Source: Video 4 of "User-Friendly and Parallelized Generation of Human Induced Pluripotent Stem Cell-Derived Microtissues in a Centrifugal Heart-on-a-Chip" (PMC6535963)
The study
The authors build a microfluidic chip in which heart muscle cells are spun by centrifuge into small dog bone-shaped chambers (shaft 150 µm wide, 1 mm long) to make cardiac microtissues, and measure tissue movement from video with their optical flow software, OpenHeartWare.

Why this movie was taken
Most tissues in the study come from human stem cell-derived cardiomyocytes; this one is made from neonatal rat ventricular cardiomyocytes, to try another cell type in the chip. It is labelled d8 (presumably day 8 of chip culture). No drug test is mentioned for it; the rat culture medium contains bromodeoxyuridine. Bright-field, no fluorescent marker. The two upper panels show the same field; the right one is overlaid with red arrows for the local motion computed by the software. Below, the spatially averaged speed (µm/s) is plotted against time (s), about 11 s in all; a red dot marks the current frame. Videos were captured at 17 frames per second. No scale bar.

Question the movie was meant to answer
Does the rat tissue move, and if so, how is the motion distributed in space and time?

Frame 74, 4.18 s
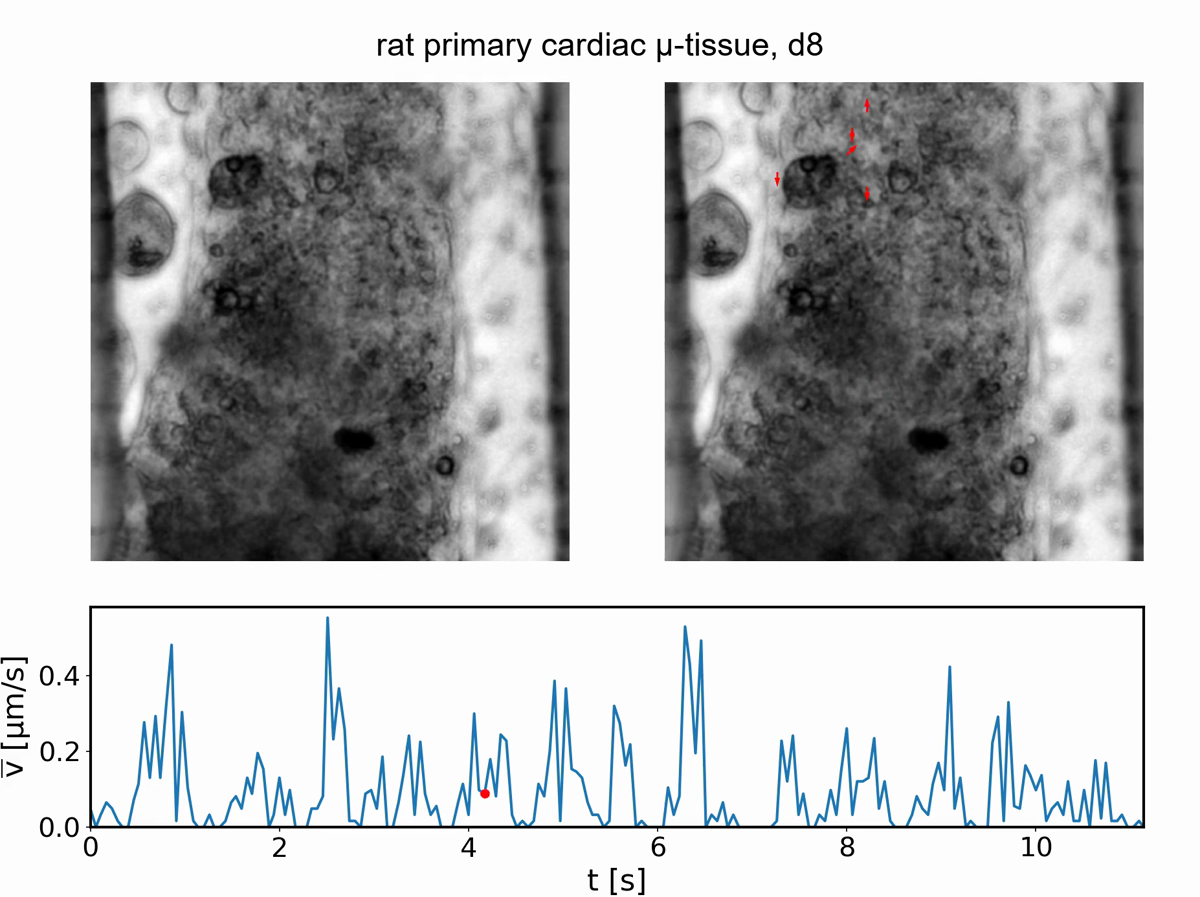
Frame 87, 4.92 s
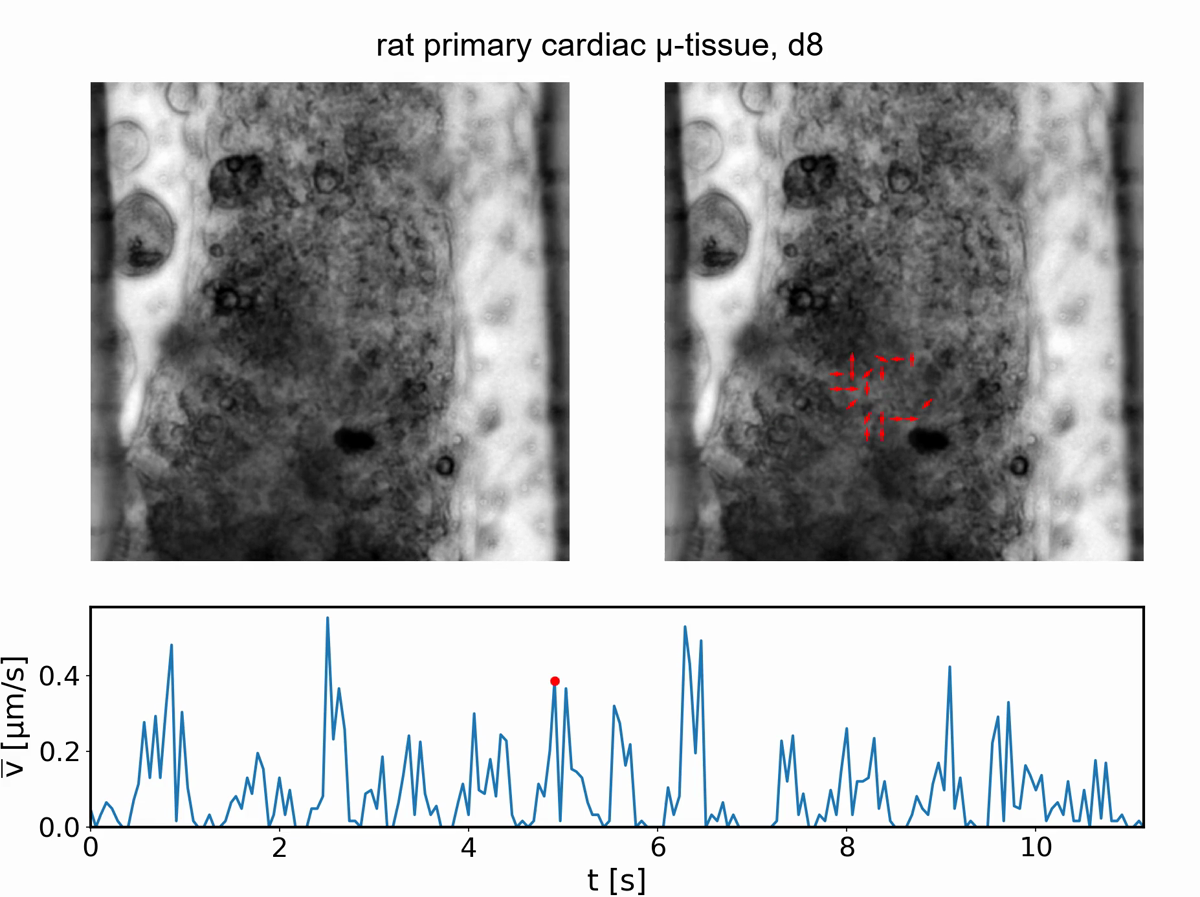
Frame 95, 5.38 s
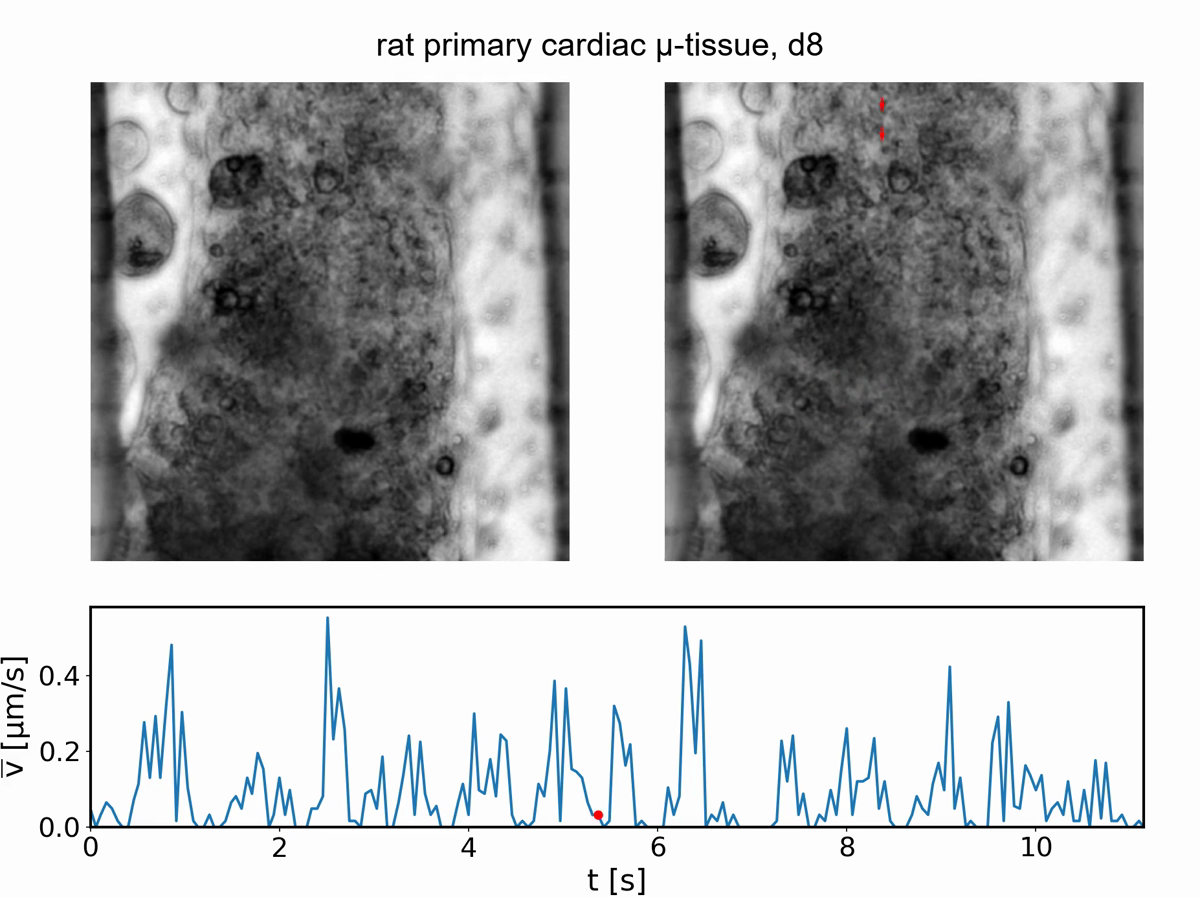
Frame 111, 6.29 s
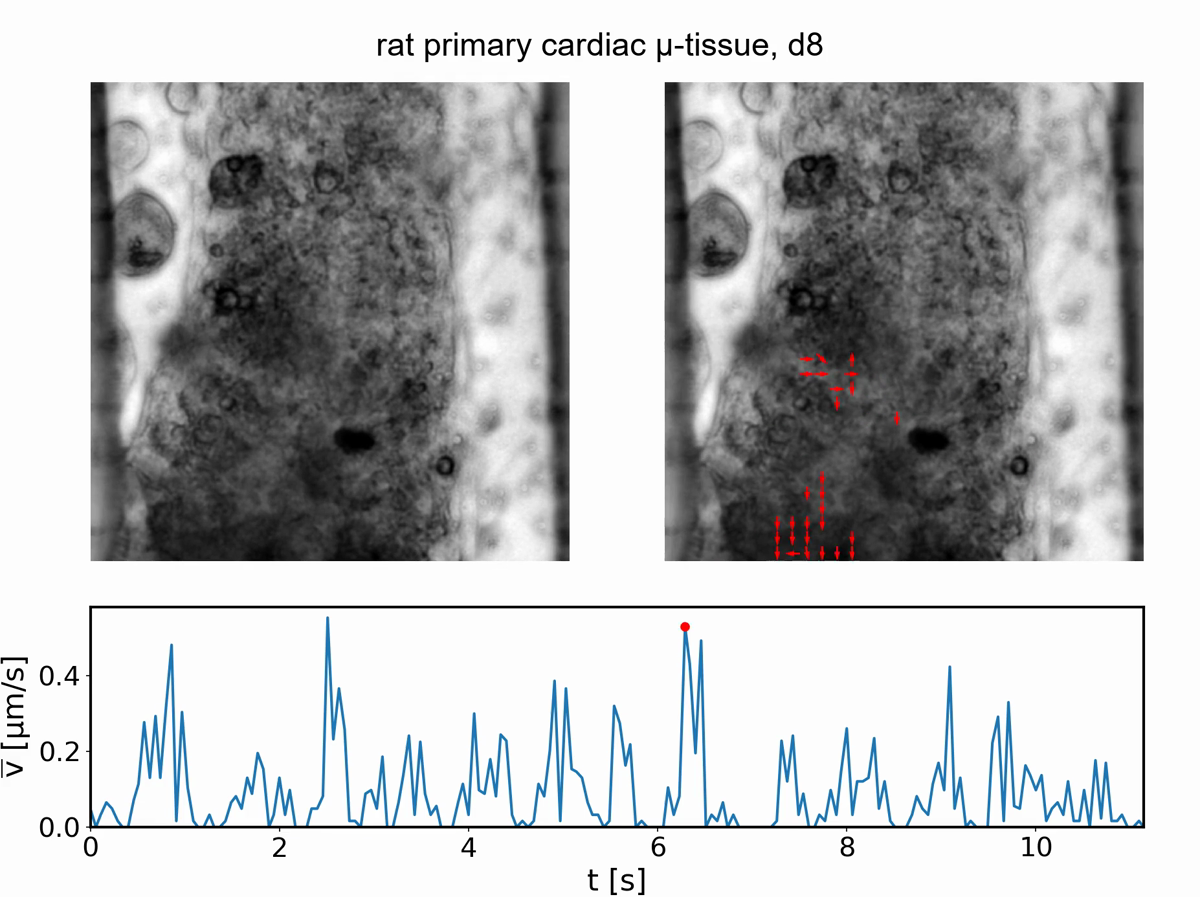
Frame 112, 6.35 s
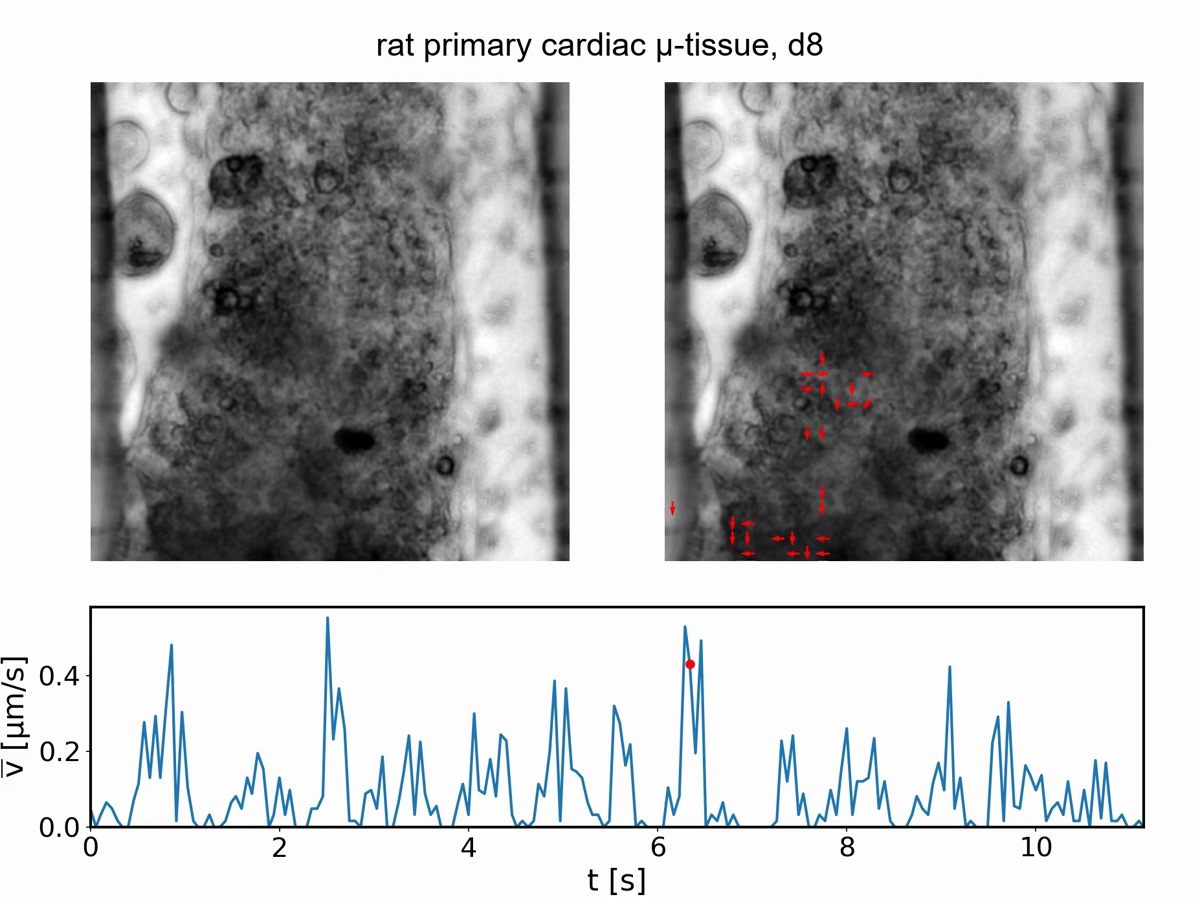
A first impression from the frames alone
From about 4 s the far end repeatedly moves shortly before the gapward patch, hinting at intermittent entrainment. Lining up the times in the notes gives far-end movement at about 4.06-4.18, 5.15, 7.3, 8.12, 9.1-9.2 and 10.87 s. Gapward beats follow at about 4.35, 5.26, 7.44, 8.41, 9.32 and 11.0 s, a lead of roughly 0.1-0.3 s and often 0.11-0.14 s. No far-end partner is recorded for the gapward beats at 6.41 and 10.3 s, and at 0.8 and 1.77 s the far end followed instead. The notes called the patches unlocked because the order changed, but this looks like a change from one phase to a loosely held other phase. A lag of 0.1 s or more is too long for ordinary conduction over about 100 µm. Delayed conduction through a few cells or fibroblasts, or mechanical triggering, could fit (inference). Several of these beats are feeble, and two similar rhythms near 1 s can hold a phase by chance for a few cycles.

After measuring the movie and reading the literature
Two beating patches align, perhaps by chance
In one rat heart-muscle strip with several separately twitching spots, the top spot moved 0.1-0.3 s before a lower spot in 7 of the last 8 beats, but an 11-second movie cannot show whether they are linked or just have similar rates.

The test that would settle this, minutes of recording with a coupling block, cannot be run. There is one rat movie, one tissue and one pair of patches, and the surrogate tests that can be run disagree, mostly favouring chance.

The strip does not beat as one. Raw-pixel motion and software arrows fall into several foci: top, centre/left-centre, right edge and bottom. The paper says this in one phrase, a "nonuniform, random beating pattern", and its only rat figure has no beating trace.

The reader's times hold up. Matched filters, with static tissue as noise control, recover twelve gapward and ten far-end beats, including the feeble far-end events at about 5.15 and 7.3 s. The gapward patch is fairly regular (0.945 s, CV 0.10), so "random" does not describe this focus well. After 4 s, 7 of 8 gapward beats follow a far-end beat by 0.08-0.33 s. The 10.3 s beat does have a partner; only the 6.4 s beat stands alone. By peak times the 5.26 s beats coincide.

Whether this is entrainment is undecided. Against it, phase runs from 0.13 to 0.92 before settling at 0.68-0.86, and interval shuffles give p = 0.15-0.38, both trains shuffled 0.11-0.27, and a start-scanned cross-correlation 0.63. Independent oscillators of 0.95-1.0 s match the run in 15-22% of simulations, and far-beat timing does not shift the gapward interval. For it, a start-scanned circular shift gives p = 0.03-0.044, oscillators of 1.1 s match in only 2%, and the far-end interval shortens towards the gapward one after its pause. The uncorrected late p of 0.011 does not survive allowing for the choice of start. Locking with 0.06 s jitter would be found in 85% of simulations, with 0.09 s in 43%, so only tight locking is made unlikely.

In 3 of 3 human tissues opened, all regions contract within about a frame. Those are controls for the method, not repeats.

Mechanism is untested. By inference, 0.1-0.3 s is too long for direct conduction and for a two-fibroblast relay, measured at 11 ms elsewhere. Four of four clean far beats leave no upward deflection at the gapward patch, against simple passive pull. The far end also mixes several sub-units, which makes matches easier.

The nearest opened paper, PMC3123623, already shows coupled cardiomyocytes losing and regaining synchrony. Verdict: a real sequence of beats; chance alignment of foci with similar rates is most likely (about 65%), loose coupling possible (about 25%).

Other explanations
1. Weak intermittent entrainment (about 25%). For: 7 of 8 late beats led, late R 0.83-0.89, far-end period shortening, circular shift p 0.03-0.044. Against: the other surrogate tests, p 0.11-0.63; leads from 0.08 to 0.33 s; 1 of 8 late gapward beats unpartnered; first two far beats follow the gapward beat; no change in the next gapward interval.

2. Direct conduction, or relay through one or two fibroblasts (under 3%). Inferred: over about 80 µm (wall spacing of about 430 px taken as the 150 µm shaft; no scale bar) the leads mean roughly 0.25-1 mm/s. Two fibroblasts gave 11 ms in PMC3123623.

3. Passive mechanical pull (about 5%). Four of four far beats clear of a gapward beat (3.09, 4.18, 8.12, 9.09 s) show no upward deflection in the gapward trace, and gapward beats at 1.60 and 6.41 s show almost none at the top at their peak. The 5.26 s beats coincide and cannot be separated. Mechanical triggering with a delay was not testable.

4. Mixed sources at the far end (a real contributor). The top holds at least three sub-units with different timing: upper, lower (3.66 s) and right (0.86, 2.63, 5.83, 7.84, 9.95 s). Treating them as one oscillator makes matches easier.

5. Noise, codec or stage shake (under 2%): excluded by checks.

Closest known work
PMC3123623 (opened at passages) is nearest: two cardiomyocyte units joined by fibroblasts lose and regain synchrony, each asynchronous spell under 30 beats. Same: intermittent locking of two beating units. Differs: built contacts, a 10 min rhythm record, electrically measured delays of 0.03-11 ms, not 80-330 ms.

PMC517946 (opened at passages): rat cardiac myocytes in connected microchambers beat independently, then synchronise by 90 min. Differs: true synchrony shown.

Abstracts only: PMC8178324, synchronised intervals in clusters; PMC7552607, chick heart fragments and their synchronisation; PMC5797104, mechanical entrainment of cardiomyocytes; PMC8313529, mechanical communication between spheroids.

Left as new: only the beat times of two foci in this one strip, and an unproven 0.2 s lead.

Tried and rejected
Noise explanation for the feeble far-end events at 5.15 and 7.3 s: rejected. Stage shake and repeated frames: rejected. Other foci against the gapward rhythm: centre R 0.13, right edge 0.15, bottom 0.39, with 4-6 events each, too few to exclude locking. A lower-top unit seemed to follow the gapward patch by 0.17 s; one template gave p below 0.01 over the whole movie, but it rests on one large event at 3.66 s, the other template gave 0.14, and after 3.9 s p = 0.83-0.97, so dropped. A check failed on memory and was rerun as a check. An earlier draft called entrainment "not supported"; the circular-shift result in a check made me soften this to "cannot tell".

